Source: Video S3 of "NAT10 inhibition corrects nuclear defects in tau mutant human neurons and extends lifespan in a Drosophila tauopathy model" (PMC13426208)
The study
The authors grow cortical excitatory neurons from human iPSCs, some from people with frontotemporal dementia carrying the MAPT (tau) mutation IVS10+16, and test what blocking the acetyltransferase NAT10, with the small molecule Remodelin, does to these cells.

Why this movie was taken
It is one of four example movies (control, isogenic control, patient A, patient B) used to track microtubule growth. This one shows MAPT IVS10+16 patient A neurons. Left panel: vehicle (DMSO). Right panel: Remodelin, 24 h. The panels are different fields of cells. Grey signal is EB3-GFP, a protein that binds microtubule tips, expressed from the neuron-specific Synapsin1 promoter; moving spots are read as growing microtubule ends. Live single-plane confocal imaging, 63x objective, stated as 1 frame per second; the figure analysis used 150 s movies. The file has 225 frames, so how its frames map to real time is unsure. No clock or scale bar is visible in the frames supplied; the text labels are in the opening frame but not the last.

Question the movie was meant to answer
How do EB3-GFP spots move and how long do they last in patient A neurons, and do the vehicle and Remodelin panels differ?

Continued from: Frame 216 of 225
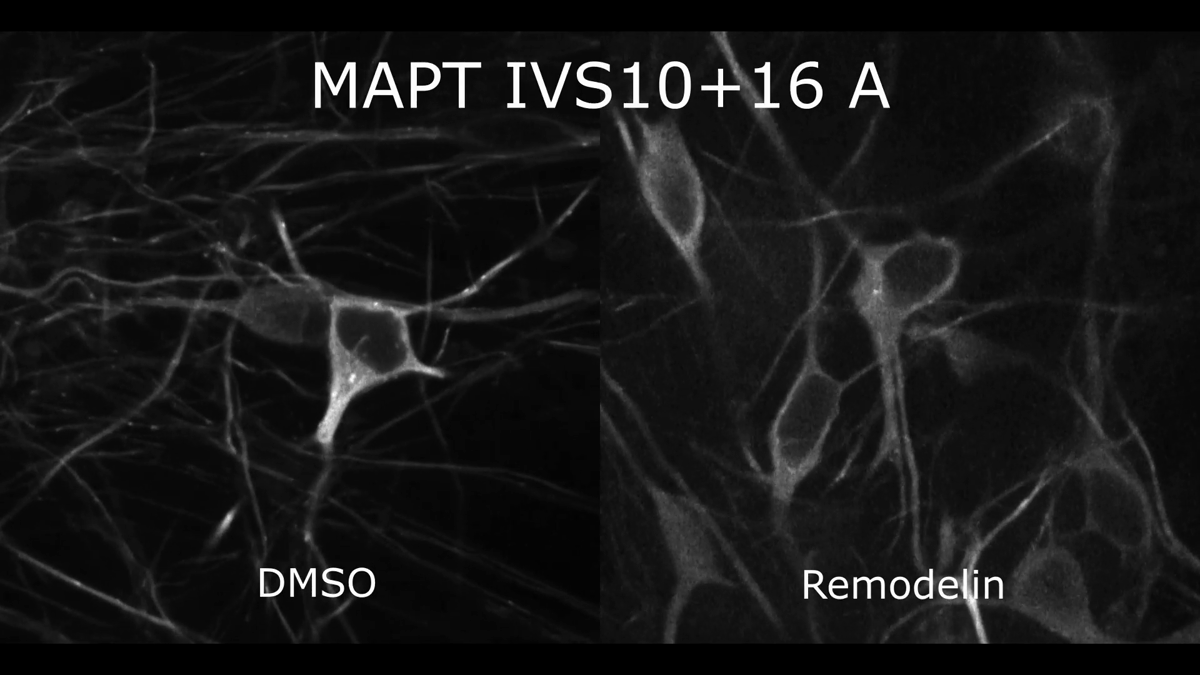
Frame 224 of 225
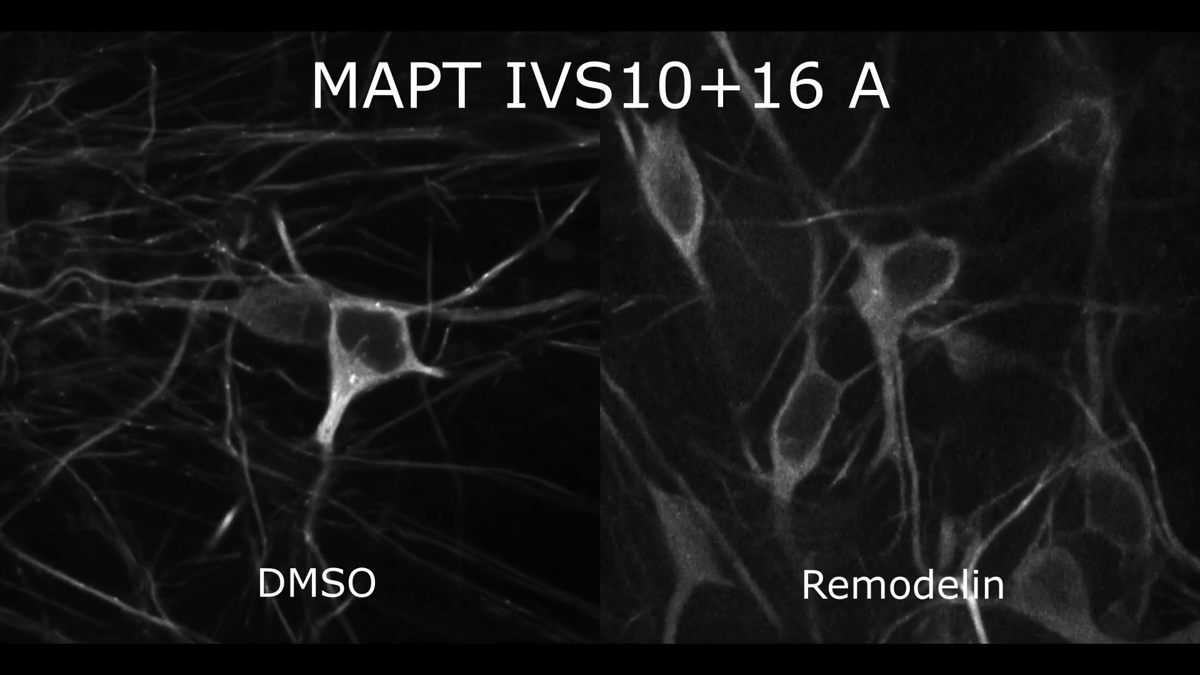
Over these last few frames, about 6 s, the neurons' form is unchanged, and microtubule ends advance only short distances. On the thin neurite of the Remodelin field an EB3-GFP comet still edges toward the elongated soma, and comets on several vehicle neurites keep their earlier courses. Fine speckles in the cytoplasm also flicker, partly from noise. The punctum in the thin cytoplasm above the strongly expressing vehicle nucleus barely moves, less than neighbouring comets would in this time, and it sits where a spot came and went before. A local EB3 pool, a paused end or a site of repeated growth is therefore more likely than one advancing cap.

The juxtanuclear spots persist in this neuron and in the central Remodelin-treated neuron, as centrosomal pools would. The EB3-containing line across the lower Remodelin nucleus also remains, supporting a lasting nuclear fold.

Microtubule growth is thus still running in both fields at the end, but any Remodelin effect on comet speed or lifetime needs tracking across many cells.

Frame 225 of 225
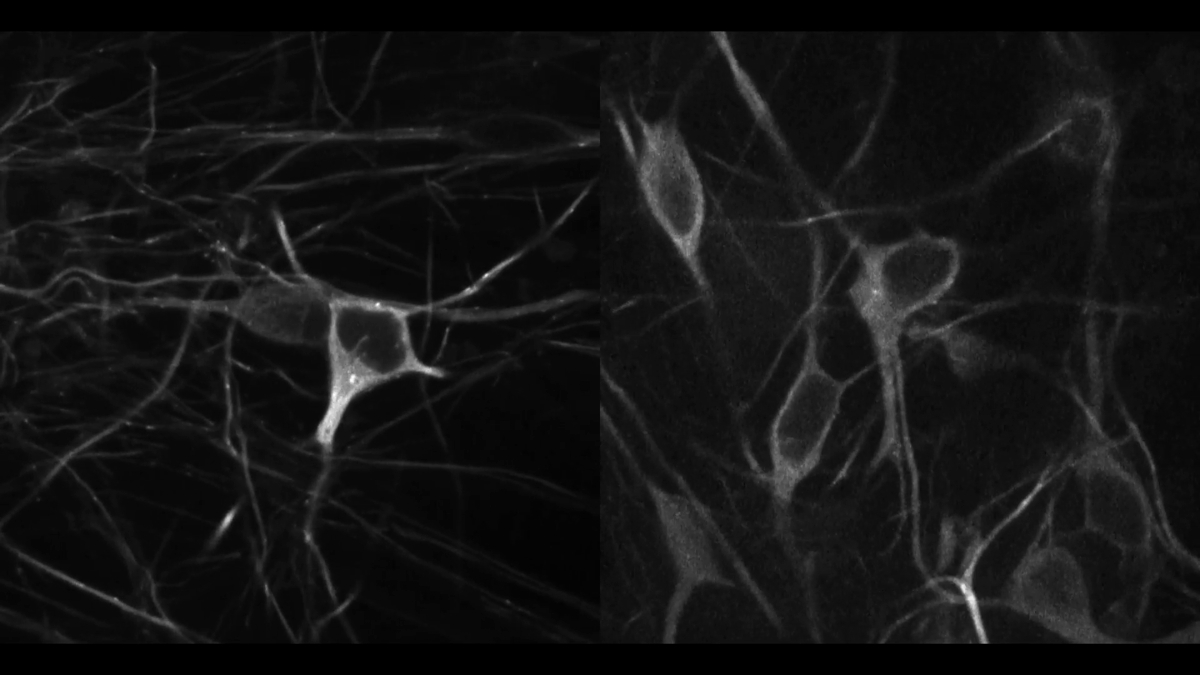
Nothing can have happened in this step: the last frame repeats the image before it, with only the labels removed. The steady juxtanuclear EB3-GFP pool, nuclear fold and neurite spots therefore say nothing about whether microtubule ends have stopped.

With the labels gone, one long process below the central Remodelin-treated neuron can be followed to a strongly EB3-containing junction of neurites. It appears to be the one of the pair whose comets ran toward the soma. That direction would fit a dendrite of this neuron, or a process of a cell beyond the junction passing the soma. The extra signal at the junction could come from overlapping processes or from a neighbour with higher expression, and contact between the cells cannot be established from one plane. It was hidden rather than newly formed, and it adds no evidence of a Remodelin effect on comet speed or lifetime.

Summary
In these human cortical neurons, microtubules grow by adding tubulin at their ends. EB3-GFP binds the growing cap and is released when growth stops, while tau binds along the lattice and tunes this cycle. Every third frame is a repeat, so the 225 frames hold 150 images, probably 150 s at the stated one per second. Neuronal form held steady throughout, while EB3-GFP comets travelled along neurites of both fields, mostly at half to three-quarters of a nuclear width per minute, roughly 0.1 µm/s if a nucleus is about 10 µm wide.

In the Remodelin field, two processes lying side by side below the central soma carried comets in opposite directions, and comets on a thin neurite ran toward an elongated soma. In the vehicle field, comets converged on one neurite (frames 1-104) and one ran outward on another for over 70 s. Between frames 75 and 76 the Remodelin field changed focal plane, but comets in the paired processes reappear near their predicted positions, so the recording probably ran on.

A juxtanuclear spot stayed fixed in the vehicle neuron throughout, with short-lived smaller puncta around it from about frame 172 to 208. The central Remodelin neuron showed a similar fixed spot from frame 76. These fit stable, perhaps centrosomal, pools.

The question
This movie shows how EB3-GFP moves, but cannot settle whether Remodelin changes it. Comets are directed in both fields and some persist for more than 70 s, so growth continues after 24 h of Remodelin. Lifetimes are minimum values, because comets also leave the plane or start before the recording. Tracked comets were somewhat slower in the vehicle field (medians about 0.09 and 0.12 µm/s, assuming the same scale). I would not read this as a drug effect: it is one field each, far fewer comets could be followed in the noisier Remodelin field, which favours fast ones, and slower Remodelin comets overlap the vehicle range. In the example movies of the control, the isogenic control and patient B, vehicle comets were instead as fast as or slightly faster than Remodelin ones. Many cells per line, at a known scale, are needed.

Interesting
1. An EB3-containing strand indents the strongly expressing vehicle nucleus throughout, and a fainter line crosses a Remodelin nucleus from frame 76. Microtubules may press into the nuclear envelope, as reported in MAPT-mutant neurons (PMC6335264). I am fairly sure of the vehicle indentation, but unsure of its cause; no comet was clearly seen running along the strand. Lamin and tubulin z-stacks in patient and isogenic neurons, with brief nocodazole, would test this.

2. The lasting juxtanuclear spots may be centrosomes or other organizing sites that retain EB3. I am confident they are stable pools, but not of their identity. Co-labelling pericentrin and a Golgi marker, then watching regrowth after nocodazole washout, would show whether microtubules start there, as the smaller puncta near frame 181 hint.

3. Comets run in opposite directions in neighbouring processes, and both ways along one thin neurite (Remodelin, frames 29-188). Axons in other human neurons have mostly outward-growing ends, while dendrites are mixed (PMC11699562). Dendrites are likely here, but passing axons of other cells could mislead. Sparse expression with MAP2 and TRIM46 labelling would assign each track and show whether the mutation or Remodelin alters polarity.

